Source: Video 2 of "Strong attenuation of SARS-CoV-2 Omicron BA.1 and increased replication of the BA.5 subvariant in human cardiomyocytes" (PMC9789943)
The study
The authors infect spontaneously beating cultures of human cardiomyocytes, made from induced pluripotent stem cells (over 90% ventricular cardiomyocytes), with SARS-CoV-2 variants. They measure virus replication, cell damage and beating.

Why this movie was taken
It provides representative recordings of cultures left uninfected or infected with Omicron BA.1, BA.2 or BA.5 at a multiplicity of infection of 0.01. Beats per 30 s were counted in these cultures. The movie joins separate clips (apparently eight), shown one after another as a single panel; a label at upper left gives the day after infection and the condition. The first clip is labelled Day 4, Uninfected and the last Day 6, Omicron BA.5. Each clip is a recording of about 25 s at about 10 frames per second on a Leica DM IL LED microscope; many frames in the file are repeats. Recordings were made every 48 h. No fluorescent marker is mentioned; the tint differs between clips (purple-yellow or grey) and is not explained. No scale is given.

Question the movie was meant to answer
How do beating and the appearance of the culture compare between uninfected cells and cells infected with each subvariant, at each day shown?

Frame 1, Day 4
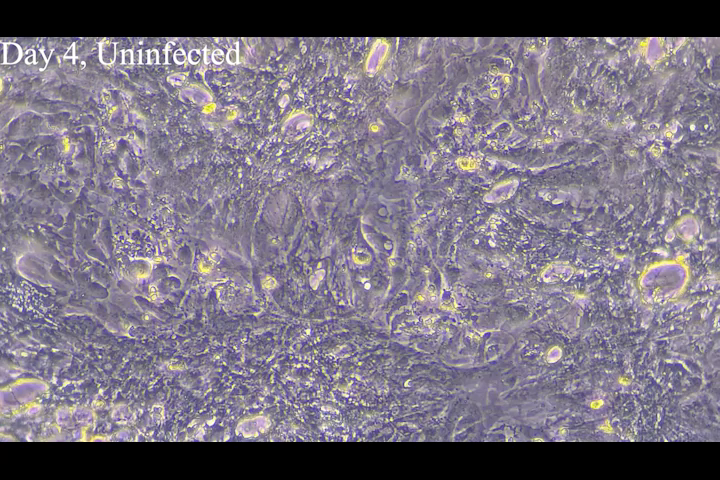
These human cardiomyocytes, grown from induced pluripotent stem cells and mostly ventricular in type, form a sheet that paces itself. In such cells, pacemaker-like ion currents and calcium cycling trigger action potentials. Calcium entering through L-type channels then releases more from the sarcoplasmic reticulum, sarcomeres shorten, and gap junctions spread excitation so that neighbours contract together. Beating therefore tests excitability, calcium handling, contractile machinery, energy supply and coupling all at once.

The experiment asks whether Omicron BA.1, BA.2 or BA.5 damages that unit. Cardiomyocytes are known from other work to express ACE2, the viral receptor. At a multiplicity of 0.01 few cells are infected at first, so widespread damage by days 4–6 would probably require several rounds of replication and spread, or signals from infected cells harming their neighbours.

This uninfected day 4 culture sets the baseline. The cells cover nearly the whole field as a continuous, attached layer, with dense granular areas, probably cardiomyocyte-rich, between smoother, flatter, spread regions. Scattered rounded, phase-bright bodies are probably dead or loosely attached cells, and some vacuole-like spaces are present, so neither feature alone will indicate infection. A single still cannot show contraction; rhythm must be judged from tissue displacement in later frames.

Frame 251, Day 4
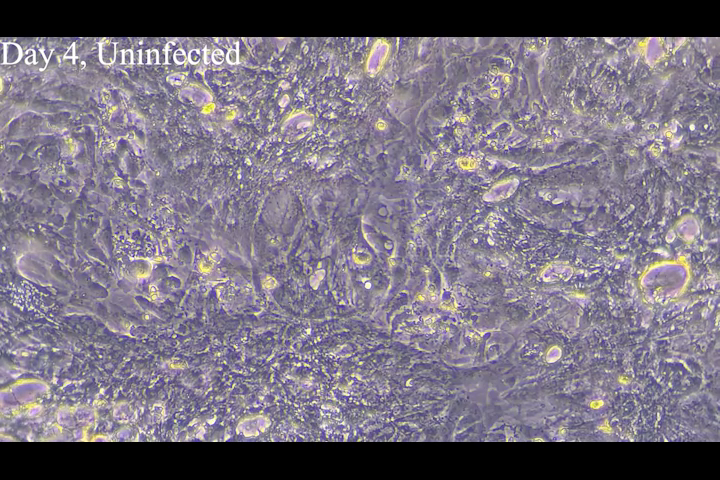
The uninfected sheet beats throughout this recording, about once per second, so its pacing, calcium release, sarcomeres and coupling all work on day 4. The dense granular areas shorten and recoil again and again, each area drawing toward its own interior, while the smooth, flat regions between them are stretched or hardly move. That marks the granular tissue as the contracting, probably cardiomyocyte-rich part and the flat cells as mostly passive. Granular areas across the field move largely in step, as expected if gap junctions carry excitation between them.

Each shortening is quicker than the relaxation that follows, as is usual for a cardiac twitch. At this rate the tissue has little rest between beats. The large rounded structures are carried only slightly by the cells around them.

One small rounded cell near a flat region creeps a short way without returning, so it is probably loosely held and a poor gauge of beating. No cell visibly detaches and no gap opens, so the layer bears its own repeated pull.

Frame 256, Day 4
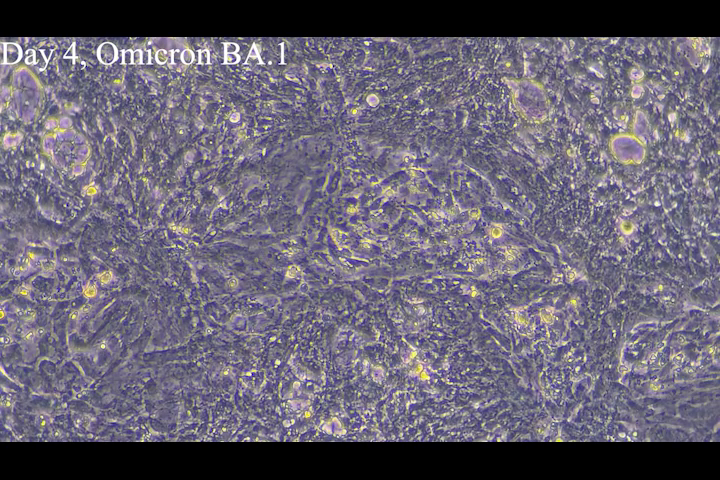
This is now a different culture, four days after infection with Omicron BA.1, so differences from the uninfected layer are between dishes, not changes in the same cells. The BA.1 cardiomyocytes still form a nearly continuous, attached sheet: dense granular areas surround flatter, spread cells, with no cleared patches or mass rounding. The scattered phase-bright round bodies and large vacuole-like structures resemble those in the control and so do not mark infection. A central island of irregular, bright-edged cells could be stressed, but could equally be a mixture of cell types.

The sheet also still contracts: the granular tissue is already shortened as the clip opens, caught partway through a beat. Some cardiomyocytes therefore still fire, release calcium and shorten.

Survival of the sheet fits limited spread from the small inoculum, or infection that has not yet killed many cells. In other work, Omicron BA.1 enters such cardiomyocytes through endosomes, without needing the surface protease TMPRSS2 (PMC11297708), so an intact, beating layer does not rule out replication.

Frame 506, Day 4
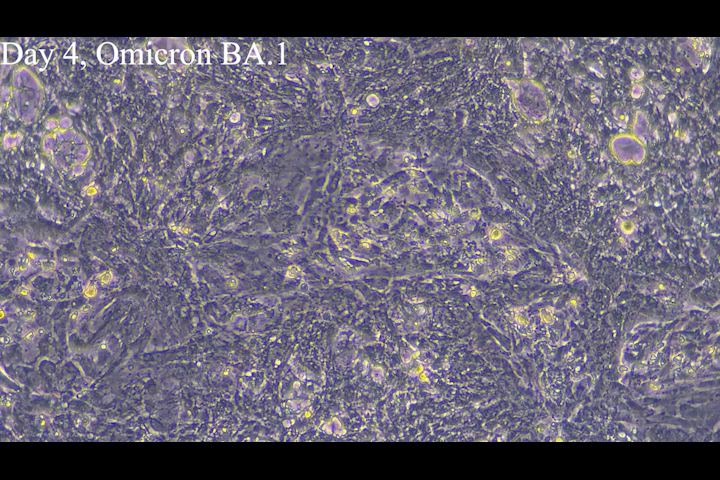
The BA.1-infected sheet beats rhythmically, so four days of infection have not stopped pacing, calcium release or contraction here. It completes about a dozen contractions in 25 s, equal to roughly 14 in 30 s, about half the rate of the day 4 uninfected culture. The beats are about 1.7 s apart early and about 2.6 s apart later, with full rest between them.

Granular areas all over the field shorten together and recoil within about a second, so excitation still spreads through coupled cells. They move about as far as in the control, which argues against gross weakening. The large vacuole-like structures are carried along, whereas the bright-edged central island hardly moves. That island probably does not contract itself and is not pulled strongly by its neighbours.

The slower rate could reflect infection, but cooling during recording or a different pacing site in this dish could do the same; in other work such cells beat faster when warmer (PMC10098744). No cell visibly bursts or peels away.

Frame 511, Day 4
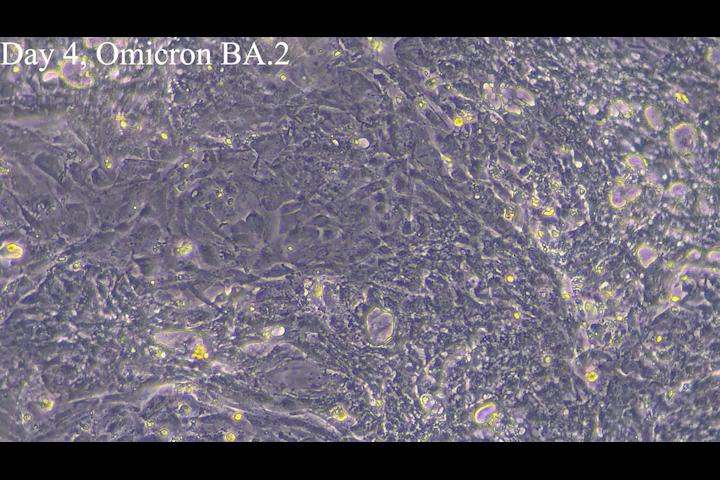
A third culture now shows the state of the cardiomyocytes four days after Omicron BA.2 infection, and it too remains a continuous, attached sheet with no cleared patches or widespread rounding. At this inoculum, the virus has either not spread far or not yet killed enough cells to break the layer; structure alone cannot tell which.

This sheet is more divided than the BA.1 one. A broad patch of thin, spread, low-contrast cells meets denser granular tissue rich in vacuole-like spaces, with elongated cells lined up along the border. The flat patch may be non-myocytes or thinly spread cardiomyocytes. Cells spreading to cover earlier losses is possible, but the uninfected culture also had flat regions, so this is not evidence of BA.2 injury. The alignment probably reflects tension between stiffer and softer areas.

The cells hold position across the two BA.2 moments, so contraction is not visible here, but two samples could easily miss a beat.

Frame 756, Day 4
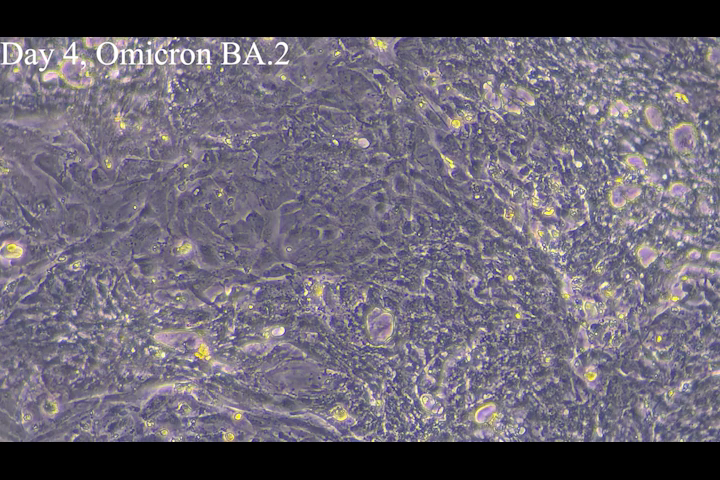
The BA.2-infected sheet beats regularly, with 11 contractions in 25 s, 2.0 to 2.8 s apart, or about 13 in 30 s. On day 4 its cardiomyocytes therefore still fire, release calcium and shorten, at a rate close to the BA.1 culture and about half that of the uninfected one. Each beat is over within about a second and the tissue returns to the same resting position.

The granular tissue does the work. Its cells converge on several centres at the same moment, carrying small refractile bodies with them, and the aligned border cells are pulled and stretched from one side. The thin, flat patch hardly moves, although it lies between contracting areas, so its cells probably are non-myocytes or cardiomyocytes too thin to shorten visibly. Separate granular areas on either side of it still beat together, so excitation reaches both, through it or around it.

Tissue displacement matches the day 4 control. No cell detaches and the border does not slip, so adhesion withstands the beating. The slower rate may reflect infection, but dish or temperature differences are not excluded.

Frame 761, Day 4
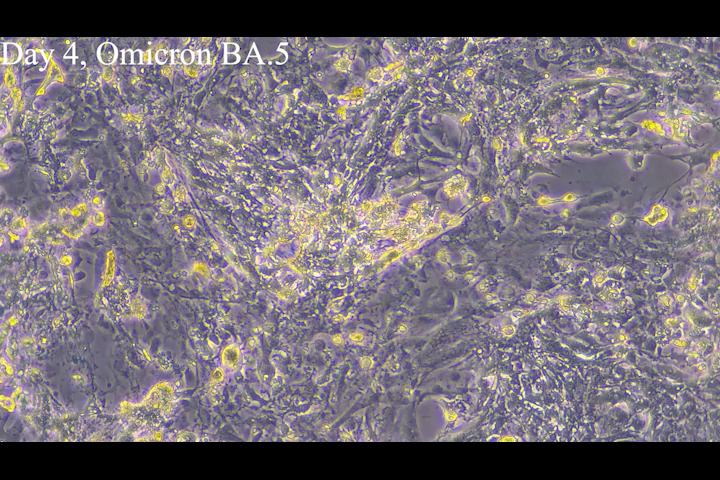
A fourth culture, four days after BA.5 infection, has the most disrupted sheet so far. Its cells no longer form an even layer: a smooth gap, apparently cell-free or covered only by very thin cells, has opened beside retracted edges and fine processes, and shrunken, rounded, refractile cells are more numerous than in the other day 4 cultures. Granular tissue is bunched into a thick central mass with straight, taut borders.

This pattern fits cytopathic injury. As infected cardiomyocytes lose adhesion and die, survivors under tension would probably retract into clumps and strands, widening the gaps. BA.5 may therefore have spread or killed faster than BA.1 or BA.2 here; in other work its spike is more fusogenic than theirs, though I cannot identify syncytia in this field. Uneven plating could also contribute, since this is a different dish.

Gaps would interrupt gap-junction conduction, but one moment cannot show whether the remaining islands beat.

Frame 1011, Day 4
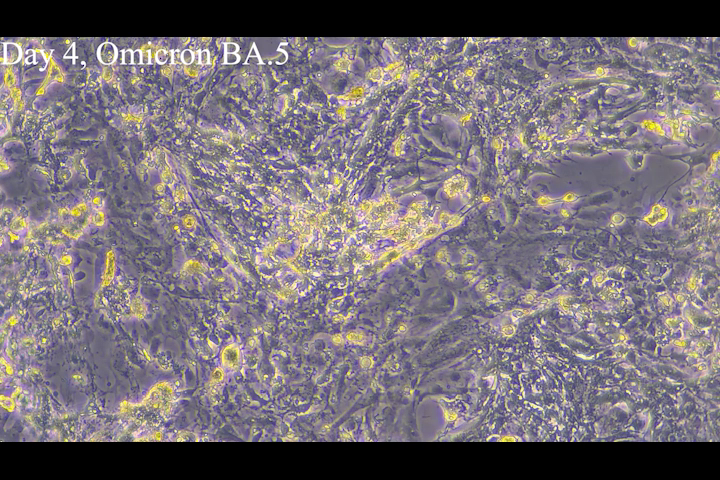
The BA.5-infected culture does not beat in this recording, although much of its tissue is still attached. Through 25 s, the granular mass, the fibres and the gap edges show no rhythmic shortening, whereas the other three day 4 cultures each contracted at least 11 times. A twitch in those sheets lasts about half a second to a second, long enough to be caught here, and one a twentieth of their usual size would have been seen. Once, the tissue shifts by a few percent of a normal beat and settles over about a second; this could be a single feeble twitch or a vibration.

Attached tissue that stays still points to failed pacing, failed calcium release or damaged sarcomeres, rather than only loss of the layer. The movie cannot separate these. In other work, SARS-CoV-2 infection breaks up sarcomeres in such cells (PMC8610601).

The gap neither widens nor closes and the mass keeps its straight borders, so the injury built up earlier, probably over hours to days. The mass creeps very slightly one way without returning. A refractile cell beside it shifts early and stays, so it is probably dying or loosely held.

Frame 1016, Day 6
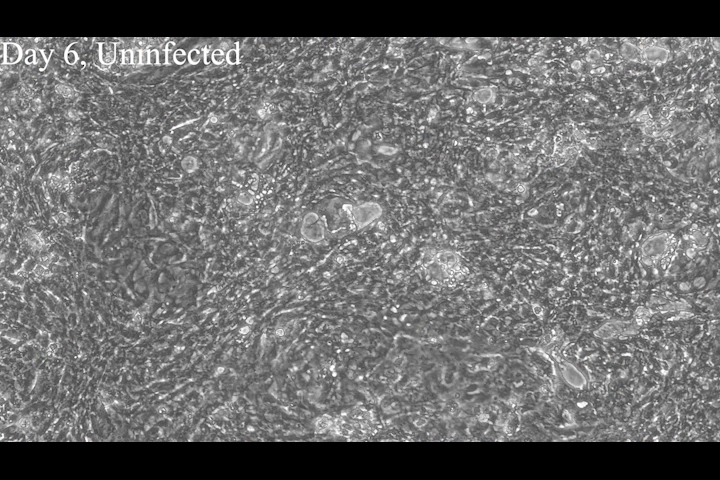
By day 6 the uninfected cardiomyocytes still maintain a dense, attached sheet, so two further days in culture have not by themselves made the tissue retract or die in this field. Fine granular tissue fills nearly all of it, with no cleared gaps, taut strands or clumping like those in the day 4 BA.5 culture. This strengthens, without proving, the reading that BA.5's disruption reflects infection rather than culture age.

The cells run in curved, locally parallel streams that bend around large, smooth-edged, vacuole-like bodies. Neighbours probably align through crowding, adhesion and shared tension; continuous contacts of this kind would favour gap-junction conduction and coordinated pull. Those large bodies and small refractile clusters persist without virus, so they remain poor markers of infection.

The changed tint makes brightness of rounded cells unsafe to compare across days. This first moment shows preserved structure, but not yet whether the sheet beats.

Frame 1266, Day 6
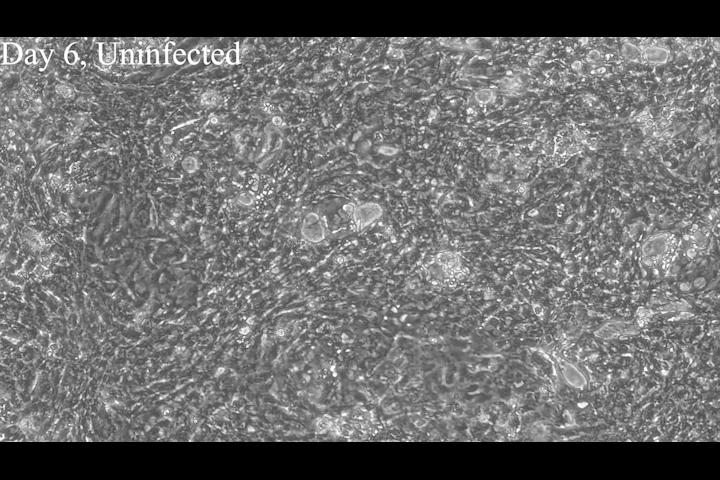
The day 6 uninfected sheet beats slowly, strongly and as one unit. It contracts seven times in 25 s, 2.8 to 4.0 s apart, or about 8 in 30 s, and recoils fully each time. Nearly the whole field shifts together: the streams of aligned, granular cells shorten toward several centres, stretching the tissue between and dragging one of the paired large bodies while its partner barely moves. Shortening is abrupt and relaxation takes up to about a second, as expected when calcium release is fast and its removal slower.

This rate is far below the roughly one beat per second of the day 4 uninfected culture. Pacing therefore varies widely without virus, perhaps with temperature, medium or dish, and a slow beat alone cannot be read as infection damage.

Other changes persist, so they are not beats. An out-of-focus body drifts in above the layer, then settles and gains texture, probably a detached cell or aggregate. A small refractile body leaves a vacuolated cluster and creeps away as a clear ring, probably a loose dying cell. Between the paired bodies, bright material dims and a rounded bleb-like profile appears. Such minor shedding occurs without virus, while the streams stay unbroken.

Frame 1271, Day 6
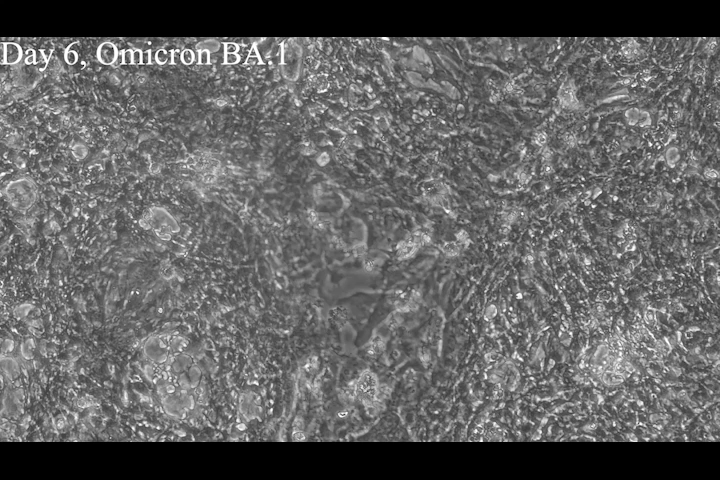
Six days after BA.1 infection, this separate culture still holds most of its cardiomyocytes in a dense, attached sheet, so any killing by the virus has not broken up the layer. With two more days for spread than in the day 4 dish, that suggests replication is limited, slow to kill, or confined to cells that have stayed attached; structure cannot separate these.

The sheet is less uniform than the day 6 control. Near its centre lies a small, smooth area, either bare or covered by very thin cells, edged by refractile clusters and clumped granular material that may be cell remains. Vacuole-like bodies are also grouped into larger clusters. Local cell loss from infection could produce this patch, but so could uneven plating or flat non-myocytes. Unlike the day 4 BA.5 tissue, its neighbours have not bunched into a taut mass.

Continuous tissue around the patch could still conduct excitation past it; whether it beats cannot be judged from one moment.

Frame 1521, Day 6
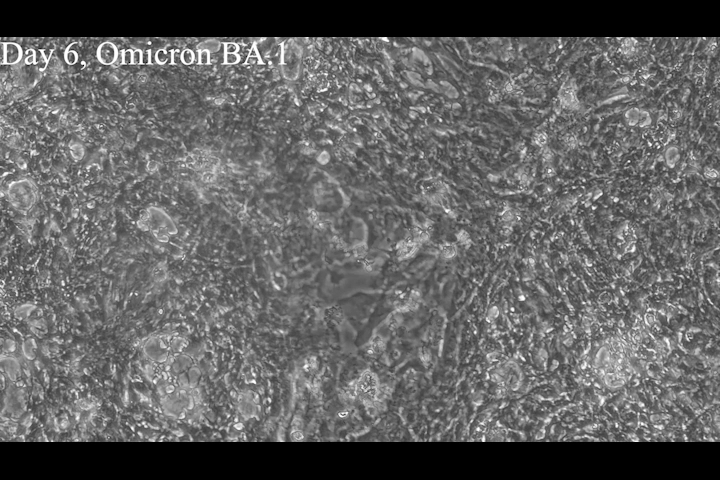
The BA.1-infected sheet still beats strongly six days after infection: it contracts nine times over this stretch, 2.4 to 4.0 s apart, equal to about 10 in 30 s. That is slightly faster than the day 6 uninfected culture, and the tissue moves at least as far, so this field shows no loss of pacing, calcium release or contractile strength.

In each beat the granular regions shorten toward their own centres at the same time. Tissue on the two sides of the central smooth patch moves apart and the patch and nearby softer strips are stretched, then everything recoils within about a second. The patch itself hardly moves, so it is probably bare or covered by cells that do not contract. Because the regions around it beat in step, excitation still reaches all of them through coupled neighbours.

The patch does not tear or visibly grow, so its edges withstand repeated pulling. The last beat is near its peak as this stretch ends. Preserved beating fits limited spread of BA.1, but one field cannot show how many cells are infected.

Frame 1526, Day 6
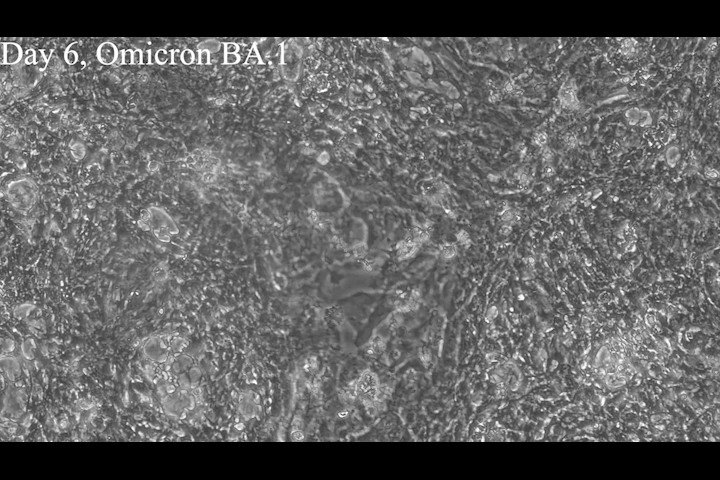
The BA.1-infected sheet is caught within its ninth contraction and is beginning to relax as the clip ends. The granular regions on both sides of the central smooth patch are at their greatest shortening at the first moment. About 0.4 s later they have given back roughly a quarter of that displacement, while the landmarks are still clearly away from their resting positions. This is why the two moments look so alike: they sample the same beat.

Earlier beats in this culture relaxed in the same way, still partly shortened after about 0.4 s and at rest by about 0.8 s. Such a decline fits calcium being pumped back into the sarcoplasmic reticulum while the stretched tissue recoils. The clip stops before the sheet reaches rest.

The layer stays attached with no new gap or rounding.

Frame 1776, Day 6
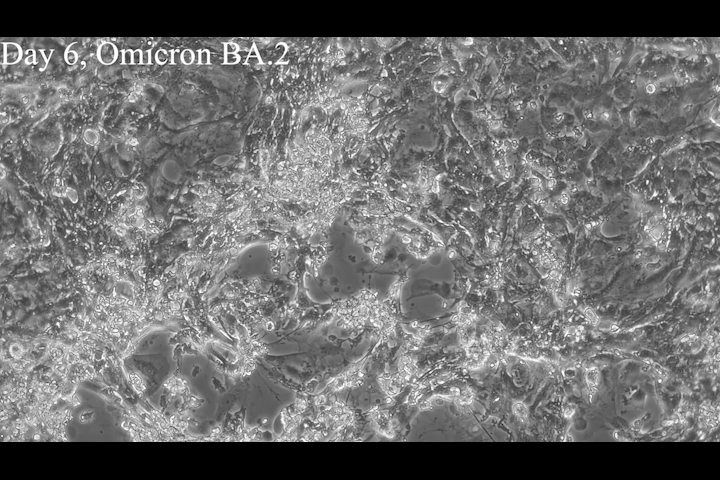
The BA.2-infected culture has lost both the integrity of its sheet and its beat by day 6. Several smooth gaps, bare or covered only by very thin cells, have curved, taut-looking rims and a few fine processes or remnants inside them. Around them lie dense drifts of small, rounded, refractile bodies, probably dead or dying cells and their fragments. The day 6 uninfected and BA.1 layers show nothing this extensive, and the day 4 BA.2 field was continuous and beating, so delayed cytopathic injury is likely: successive rounds of infection kill cells, and survivors retract as attachments fail. Field or plating differences could contribute.

Flatter and aligned cells remain between the gaps, but neither they nor the free gap rims shift through the whole 25 s, a time in which the day 6 BA.1 sheet beat nine times. Contractions a twentieth as large as in that sheet would have been seen, so beating in this field has stopped or is extremely weak. Lost gap-junction paths, failed pacing or calcium release, and damaged sarcomeres could each explain that. Only loose bodies move, drifting steadily over the layer in the medium.

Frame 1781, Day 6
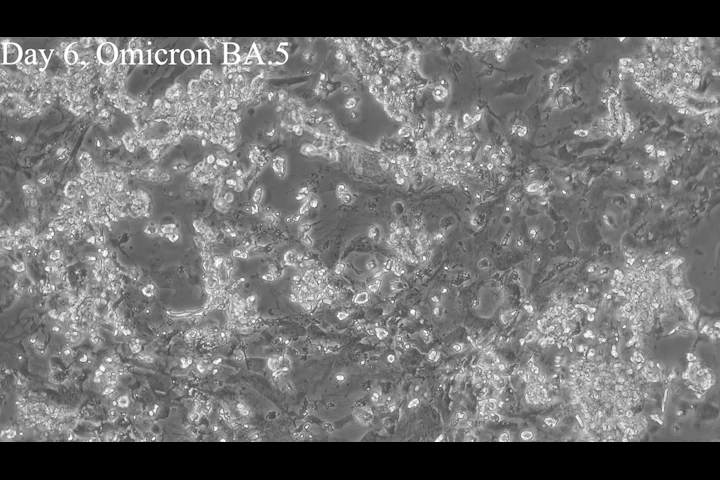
Six days after infection, this separate BA.5 culture has largely lost its tissue organisation and is the most damaged so far. The cardiomyocytes no longer form a sheet: rounded, refractile cells and fragments pile into clumps, while others sit singly or in small groups on smooth ground that is bare or covered by very thin cells. In the day 6 BA.2 culture, by contrast, textured tissue still surrounded discrete gaps. With the day 4 BA.5 gaps and the intact day 6 control, this supports progressive cytopathic injury, with successive rounds of infection killing cells and breaking their attachments, though these are different dishes.

Flat, spread cells persist between the clumps. They may be non-myocytes or thin surviving cardiomyocytes that are less susceptible or not yet killed. A taut, curved strand along one gap shows that some tissue still bears tension.

With so few continuous contacts, excitation could probably spread only within isolated patches. One moment cannot show whether any still beat.

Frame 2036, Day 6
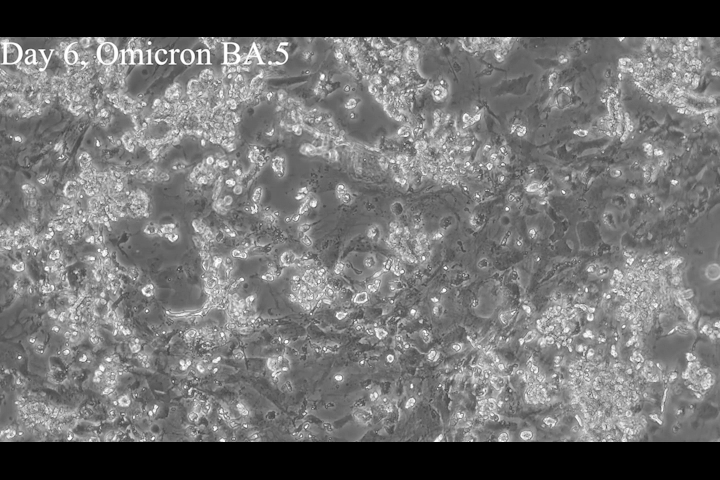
The BA.5-infected cells do not contract over these 25 s. The refractile clumps, the flat spread cells, the gap rims and the taut strand all stay in register, apart from a very slow one-way drift. Soft clumps beside open gaps meet little resistance from neighbours, so even modest sarcomere shortening should move their edges, and contractions a twentieth as large as in the day 6 BA.1 sheet would have been seen. Beating in this field has therefore stopped or become extremely weak. Dead cells cannot fire, and any survivors may be cut off from a pacing source or have failing calcium release or sarcomeres; stillness cannot separate these.

The clear movements are of loose material. Several bodies drift past in the medium, and in the last two seconds a rounded, ring-like body floats in from the edge of the field over a smooth gap. Because the rims beside it do not move, it is probably a detached cell or bleb carried by the medium, not one seen leaving the layer. The gaps themselves do not grow, consistent with damage built up over hours to days.

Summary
Human cardiomyocytes beat as a sheet when electrical firing, calcium release, sarcomere shortening, adhesion and gap-junction coupling all work together. On day 4 the uninfected sheet beat about once per second. The BA.1 and BA.2 sheets were also continuous and beat about half as often, with similar tissue movement. In all three, the granular areas shortened together while flat areas stayed passive. The BA.5 culture had a smooth gap, rounded cells and a thick, taut mass, and did not beat, although much tissue was still attached.

By day 6 the uninfected sheet beat slowly and strongly. The BA.1 sheet, mostly continuous around one small smooth patch, beat slightly faster and at least as strongly. The BA.2 culture had several gaps and drifts of refractile bodies, and the BA.5 culture was largely clumps and isolated cells; neither beat. Successive rounds of infection, death and detachment probably explain this, but no clip shows a gap forming.

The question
For these fields the movie answers both parts. Approximate contractions per 30 s, scaled from 25 s, were: day 4, uninfected 30, BA.1 14, BA.2 13, BA.5 none; day 6, uninfected 8, BA.1 10, BA.2 and BA.5 none. Appearance follows the same order: BA.5 is disrupted by day 4, BA.2 between days 4 and 6, and BA.1 keeps a beating sheet. The loss of beating in BA.5 and later BA.2 is the clear contrast. The slower rate of BA.1 and BA.2 on day 4 is not, because the uninfected rate itself fell almost fourfold between the two days; such cells beat faster when warmer (PMC10098744). Each condition appears as one field per day, probably from different dishes or positions, so the movie gives no measure of variation.

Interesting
1. The day 4 BA.5 tissue was silent while much of it was still attached. Beating may therefore fail before cells detach. I am fairly sure of the stillness in this field, not of its cause. Image calcium and pace the tissue electrically: calcium transients without movement would point to the sarcomeres, and recovery on pacing would point to lost pacemaking or conduction.

2. Flat cells hardly moved during beats on day 4, and flat, spread cells persist between the BA.5 clumps on day 6. They could be resistant non-myocytes or thin surviving cardiomyocytes. Their passivity on day 4 is fairly certain, their identity unknown. Stain for troponin T, vimentin, ACE2 and viral nucleocapsid.

3. Each beat of the day 6 BA.1 sheet pulls apart the two sides of its smooth patch. The patch could be a contained infection focus or uneven plating, and repeated pulling might widen holes left by dying cells; confidence in either idea is low. Follow the same field from before infection, with and without a myosin inhibitor, measuring viral load so that changed replication is not mistaken for reduced pulling, then stain for nucleocapsid.

